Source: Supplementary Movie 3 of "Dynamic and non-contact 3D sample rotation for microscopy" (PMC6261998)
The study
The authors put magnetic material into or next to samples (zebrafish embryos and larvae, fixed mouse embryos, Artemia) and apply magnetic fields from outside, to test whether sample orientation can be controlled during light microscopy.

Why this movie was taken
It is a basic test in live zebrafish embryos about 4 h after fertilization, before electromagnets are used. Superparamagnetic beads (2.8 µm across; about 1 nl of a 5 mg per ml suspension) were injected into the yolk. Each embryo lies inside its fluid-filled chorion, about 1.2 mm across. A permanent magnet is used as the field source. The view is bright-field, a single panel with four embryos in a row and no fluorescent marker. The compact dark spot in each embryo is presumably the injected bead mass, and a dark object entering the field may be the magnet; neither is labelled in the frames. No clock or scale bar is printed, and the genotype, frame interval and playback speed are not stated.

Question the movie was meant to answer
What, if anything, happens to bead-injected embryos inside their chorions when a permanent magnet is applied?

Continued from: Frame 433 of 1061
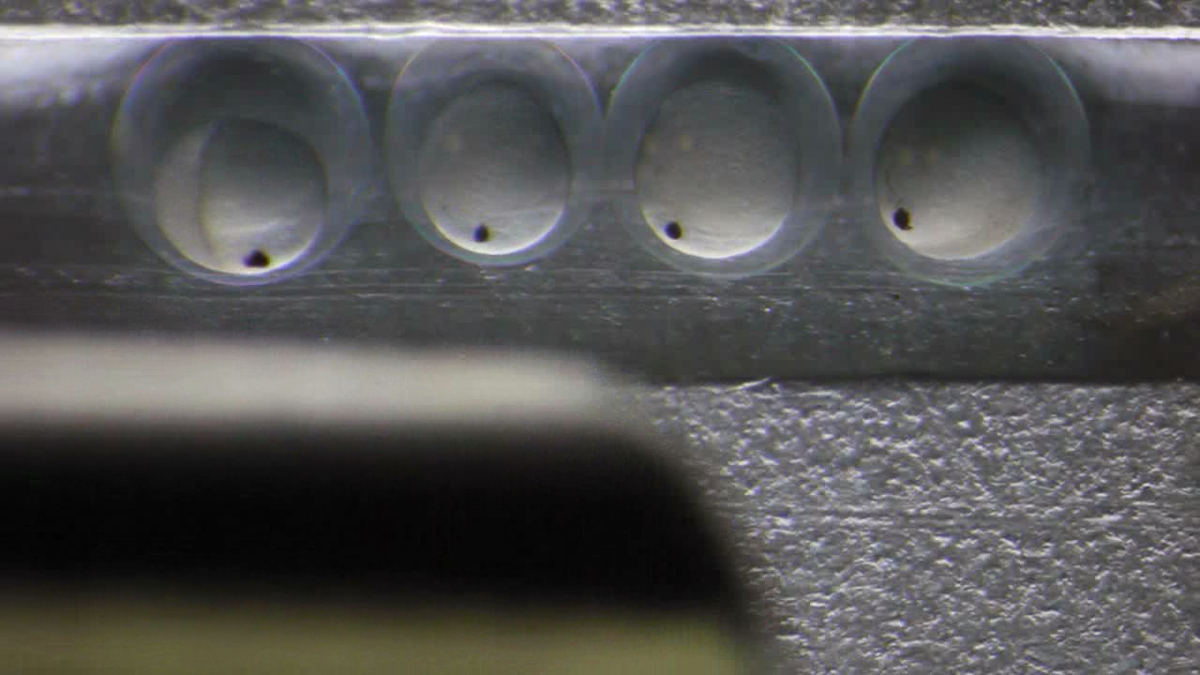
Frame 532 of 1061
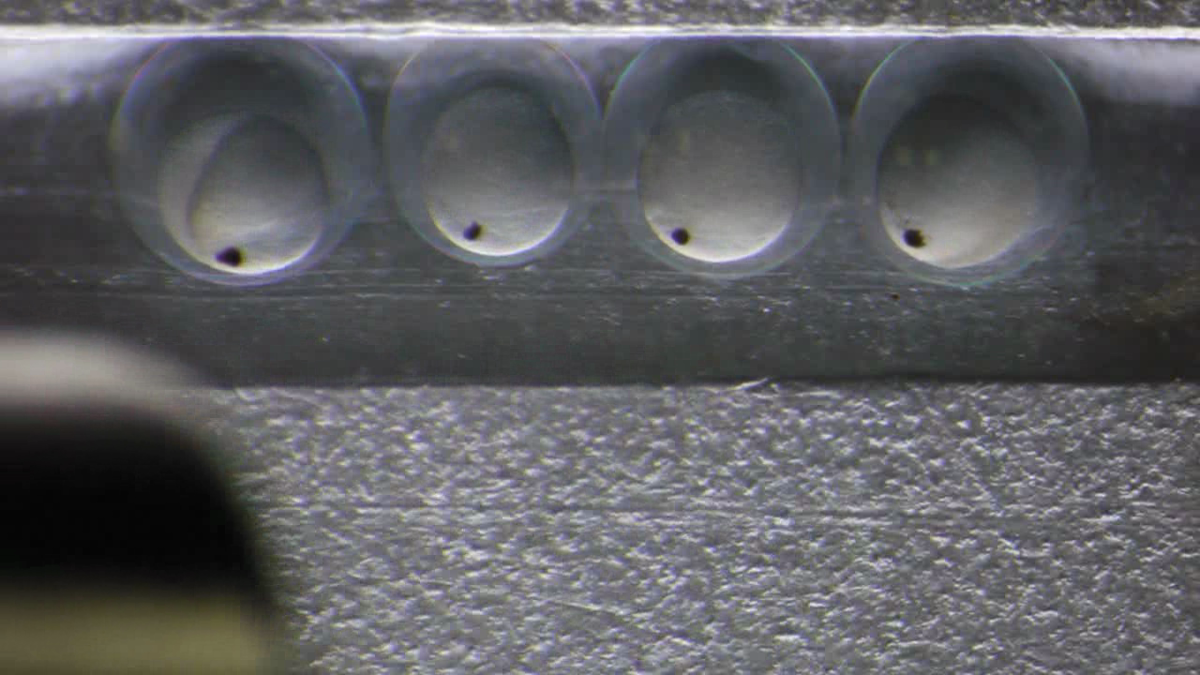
The embryos complete another out-and-back rotation, tracking the end of the presumed magnet as it slides past the fourth embryo, out of view, and back beyond the first. The swing passes along the row in sequence: on the way out the first three turn early and the fourth lags until the end passes it. On return, the third and fourth reverse first, then the second, while the first barely moves until the end nears it and then turns fastest. This repeats the local response seen before and again argues against a common jolt or flow.

In the fourth embryo, the pale band and specks return beside the load as it swings, then fade again on reversal. In the third, the pale patch opposite the load comes and goes in the same way. In the first, the curved boundary swings past upright and blurs, then sharpens and tilts back with its load. These recurring landmarks strengthen the case for whole-body rotation, including some roll, and make stray beads pulled progressively through yolk less likely. The third and fourth remain a little short of their starting orientation and are still turning slowly, so drag has probably left their return unfinished.

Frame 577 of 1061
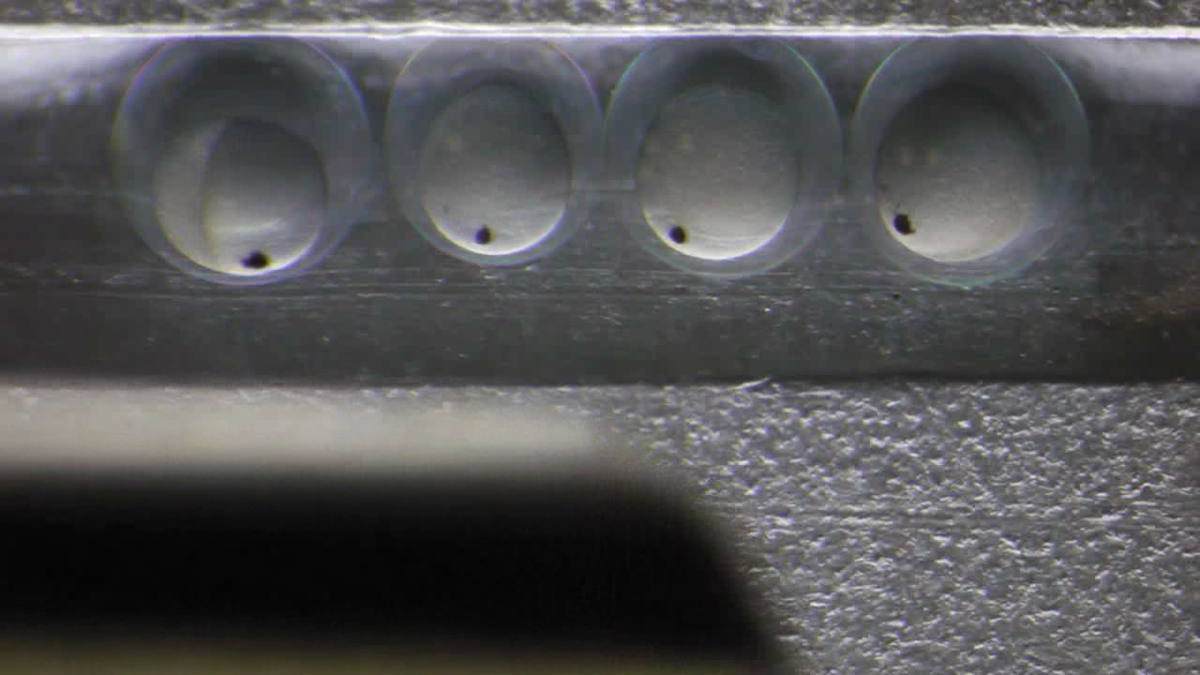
The embryos first keep turning toward the receding end of the presumed magnet, then reverse one after another as it returns along the row. All four loads creep further the original way while the end withdraws past the first embryo, so even the weaker pull still turns them slowly.

On the return, the first embryo reverses first and fastest, the second follows, and the third has barely begun, while the fourth keeps edging the original way and then nearly stalls. The end is still on the first embryo's side of the fourth, so the field there has probably not yet changed direction much.

In the first embryo, the curved boundary swings upright with its load, again indicating whole-body rotation. That load still points nearly straight toward the magnet's flank, although the end has passed well beyond it. Viscous drag may be delaying the turn, or the flank may also attract the beads.

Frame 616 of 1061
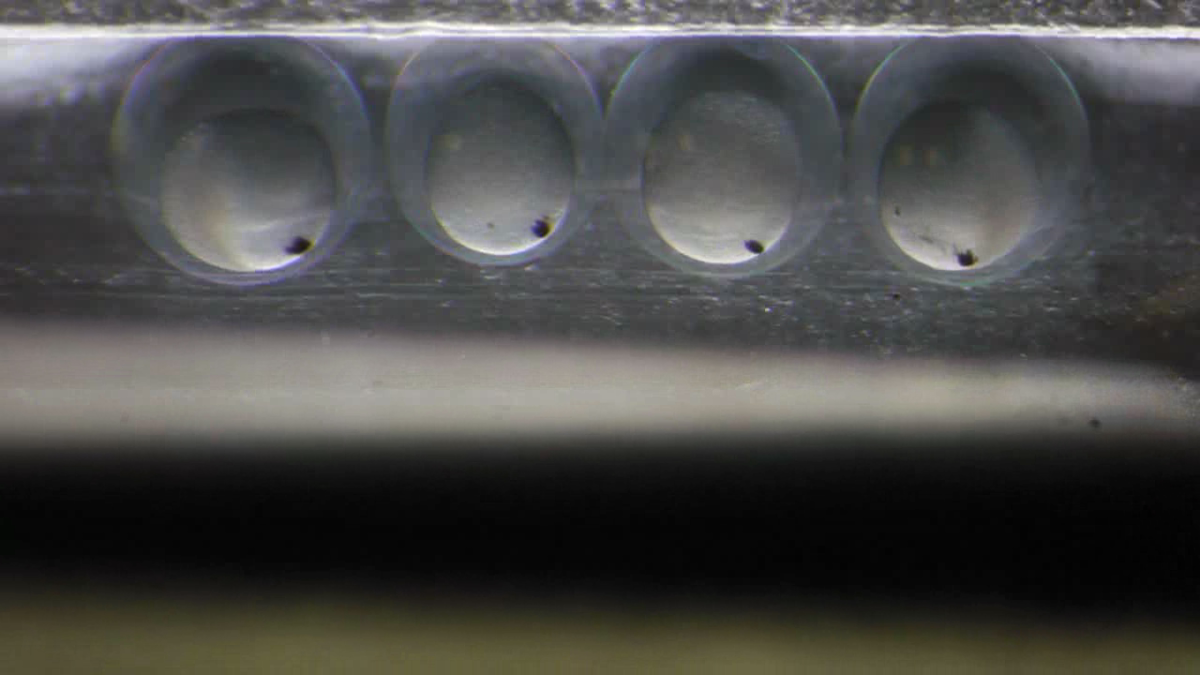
The reversal now spreads along the whole row as the presumed magnet closes in and its end slides past the fourth embryo and out of view. The first two embryos turn fastest early and then slow markedly, the third follows, and the fourth, which had nearly stalled, starts slowly and is turning fastest at the close. Its load now faces the magnet almost directly. This sequence again fits each embryo responding as the field direction changes locally.

The first load continues past the point facing the magnet's flank before nearly stopping at a slant. The flank therefore did not hold it there, so drag better explains its earlier lag, although the slant suggests it does not simply point at the distant end.

In the first embryo, the curved boundary blurs away, while specks return beside the load in the second and fourth, probably because the bodies also roll. The third and fourth bodies shift slightly toward the magnet within stationary chorions, and the yolks show no visible rupture.

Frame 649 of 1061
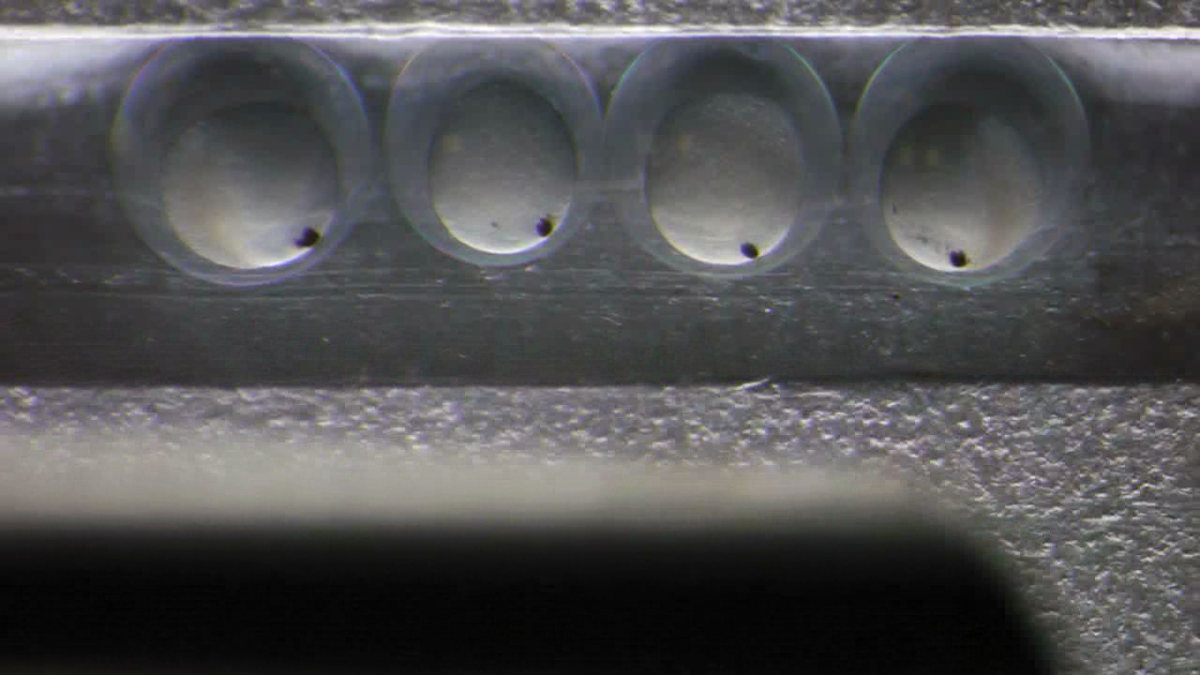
The embryos begin splitting into two responses as the presumed magnet retreats and its end slides back into view past the fourth embryo. At first the third and fourth loads creep a little further the way they had been turning and then pause. Once the end starts back, both reverse, slowly and then faster, with the fourth moving most. The first embryo never reverses: its load keeps creeping toward the fourth embryo's side, while the second's barely moves. This again fits a field whose direction changes first near the end, and opposite turns in neighbours cannot come from one shared jolt or simple flow.

The reversal gathers speed while the magnet backs away, so its pull still overcomes drag at this distance and the change in field direction probably matters more than the weakening.

In the second embryo the yolk speck keeps its spacing from the load, and in the fourth the specks remain beside it, so the yolk still appears to hold the beads. The bodies hardly shift within their chorions.

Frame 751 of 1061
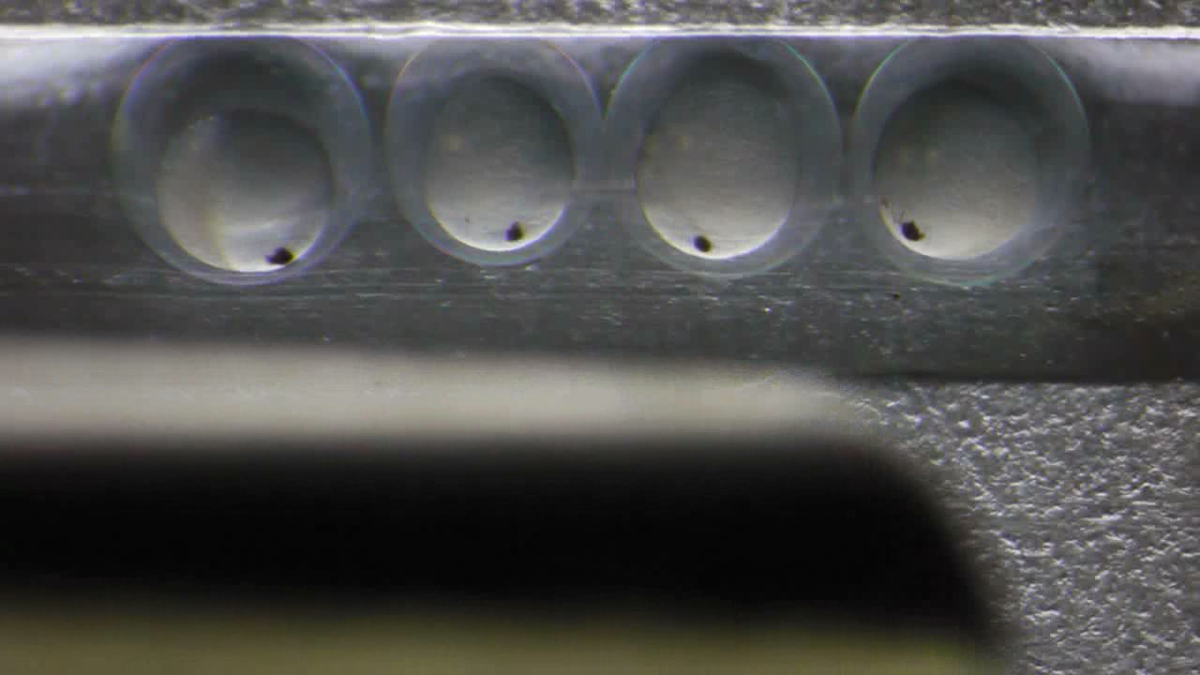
The split between neighbours resolves and all four embryos turn the same way as the presumed magnet's end withdraws past the first embryo and out of view. The second to fourth loads swing most early. The first, which had not been reversing, now reverses too and turns fastest as the end passes it. Every load keeps creeping that way even with no magnet in view, probably under a weak remaining field. On the return the first reverses first, then the second and third, while the fourth edges on before barely starting back.

The end is again near the fourth embryo, and closer to the row than before, yet every load still sits further toward the first embryo's side than at the start. Orientation therefore depends partly on the magnet's recent path, probably because viscous drag makes the embryos lag behind the field.

In the first embryo the curved boundary tilts and swings back with its load, and in the second the yolk speck roughly keeps its spacing, again favouring reversible whole-body rotation.

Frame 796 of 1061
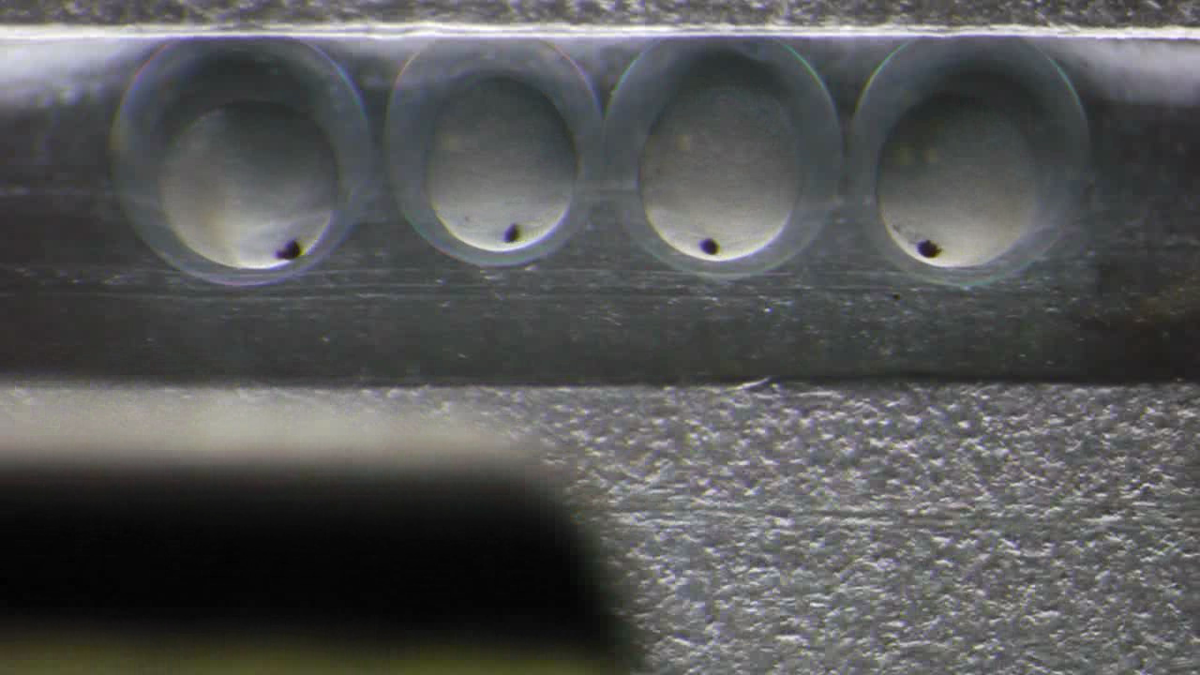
The embryos complete another turn as the presumed magnet's end slides past the fourth embryo, leaves view and returns to near the second and third. On the way out all four loads swing toward the fourth embryo's side, farthest in the fourth and least in the first. They then slow, so their earlier displacement was probably unfinished turning and not a fixed memory of the magnet's path.

On the return, the second to fourth reverse and speed up, while the first turns back only at the close. The second regains nearly its starting orientation; the others are still a little short and turning. The first three reach higher speeds than on the way out although the magnet is now somewhat farther away, probably because its end sweeps past them more quickly. The fourth turns fastest on the way out, as the end passes it.

The second embryo's yolk speck stays beside its load. In the fourth, however, the load returns to its earlier place but the body does not: the dark dot in the yolk, still about 0.4 mm from the load, lies nearer the margin than in previous cycles, and the pale band has spread and then faded. The magnet sets only where the load points, so the body has probably rolled about it, although slow slip of the load is not excluded. No rupture is visible and the chorions stay stationary.

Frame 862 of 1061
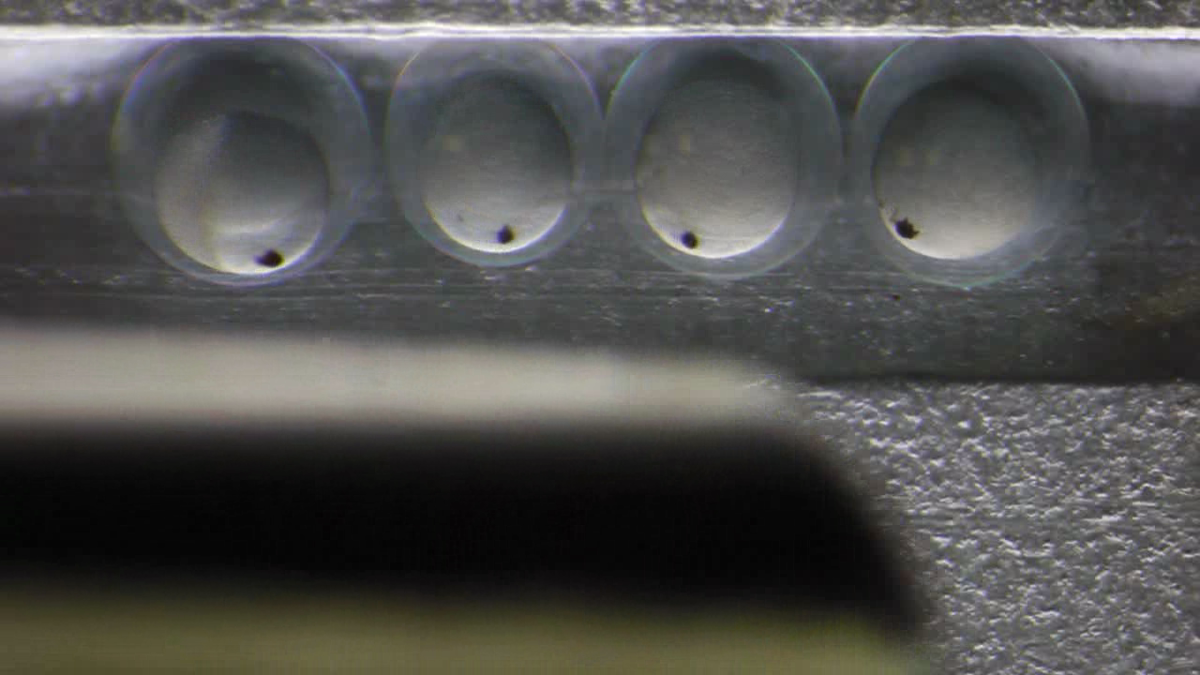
The embryos repeat the reversible rotation, following the end of the presumed magnet past the first embryo and back toward the fourth. On the way out all four loads swing toward the first embryo's side, most in the first and progressively less along the row, quickly at first and then slowing to a creep. On the return the first reverses first, then the second, which turns fastest once the end has passed it. The third follows late and the fourth has barely begun.

The end has now passed well beyond its earlier position between the second and third and is closer to the row, yet no load has fully regained its starting place. This again shows the embryos lagging a moving field, probably through viscous drag in the perivitelline fluid.

In the first embryo the curved boundary sharpens and then blurs as the load swings out and back, while the second's yolk speck nearly keeps its spacing. Reversible whole-body turning with some roll remains the best reading, with no visible yolk rupture.

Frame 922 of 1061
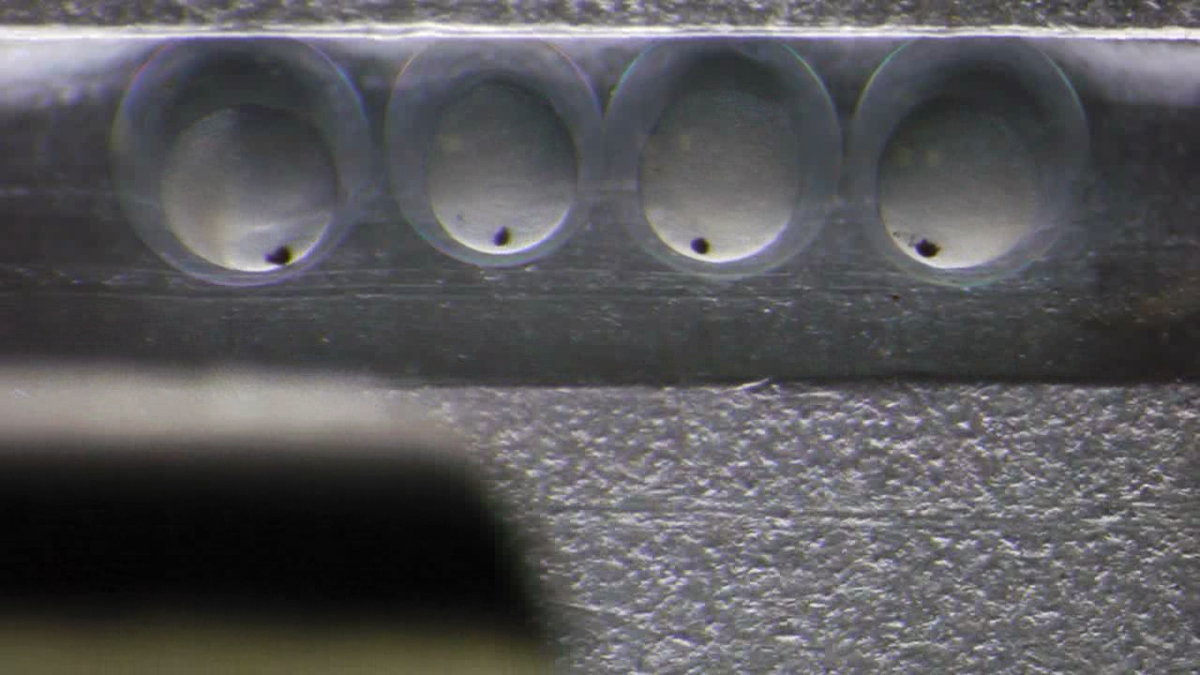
The embryos go through another out-and-back rotation as the presumed magnet's end slides past the fourth embryo, out of view, and back to the first two. Outward, the second and third turn fastest early and then slow, the fourth starts slowly and turns fastest once the end has passed it, and the first turns least. On the return the fourth reverses first, then the third and second, and the first only at the close, when it turns fastest of all, again following the end along the row.

Midway through the return, the end passes nearly the same place along the row as at the start, yet every load lies further toward the fourth embryo's side. This path dependence is what viscous lag predicts, although the magnet is also farther away by then. The first embryo has now regained its starting orientation and the second slightly overshoots, while the third is just short and the fourth clearly so.

The second embryo's yolk speck remains beside its load, and the third's pale patch comes and goes with the swing. The fourth's dark dot has moved to the very margin of the body and its pale band is hardly visible, so its slow roll about the load continues. The outlines stay smooth, and the yolks probably still anchor the beads while the embryos turn as whole bodies within stationary chorions.

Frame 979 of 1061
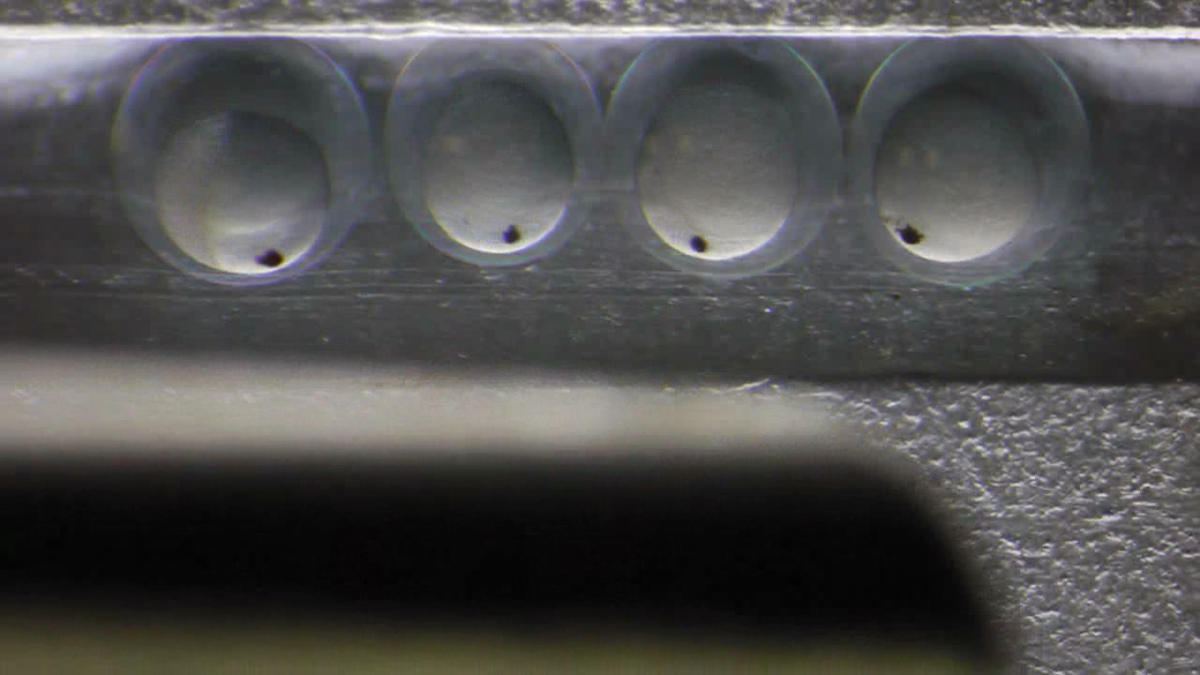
The embryos go through another reversible rotation as the presumed magnet's end withdraws past the first embryo and then returns along the row to the fourth. On the way out all four loads swing toward the first embryo's side, farthest and fastest in the first and least in the fourth, then slow to a creep. The first reverses soon after the end starts back. The second stalls, then turns fastest once the end has passed it. The third follows late, while the fourth edges on and only starts back at the close.

The end now lies well beyond its starting place, yet only the second load has overshot its earlier orientation. The first and third have nearly regained theirs, and the fourth remains displaced, again as expected if viscous drag makes the embryos lag behind the field.

The first embryo's curved boundary sharpens and blurs with the swing, again favouring whole-body turning with some roll. The bodies end slightly toward the first embryo's side within stationary chorions, so small shifts accompany rotation, with no visible yolk rupture.

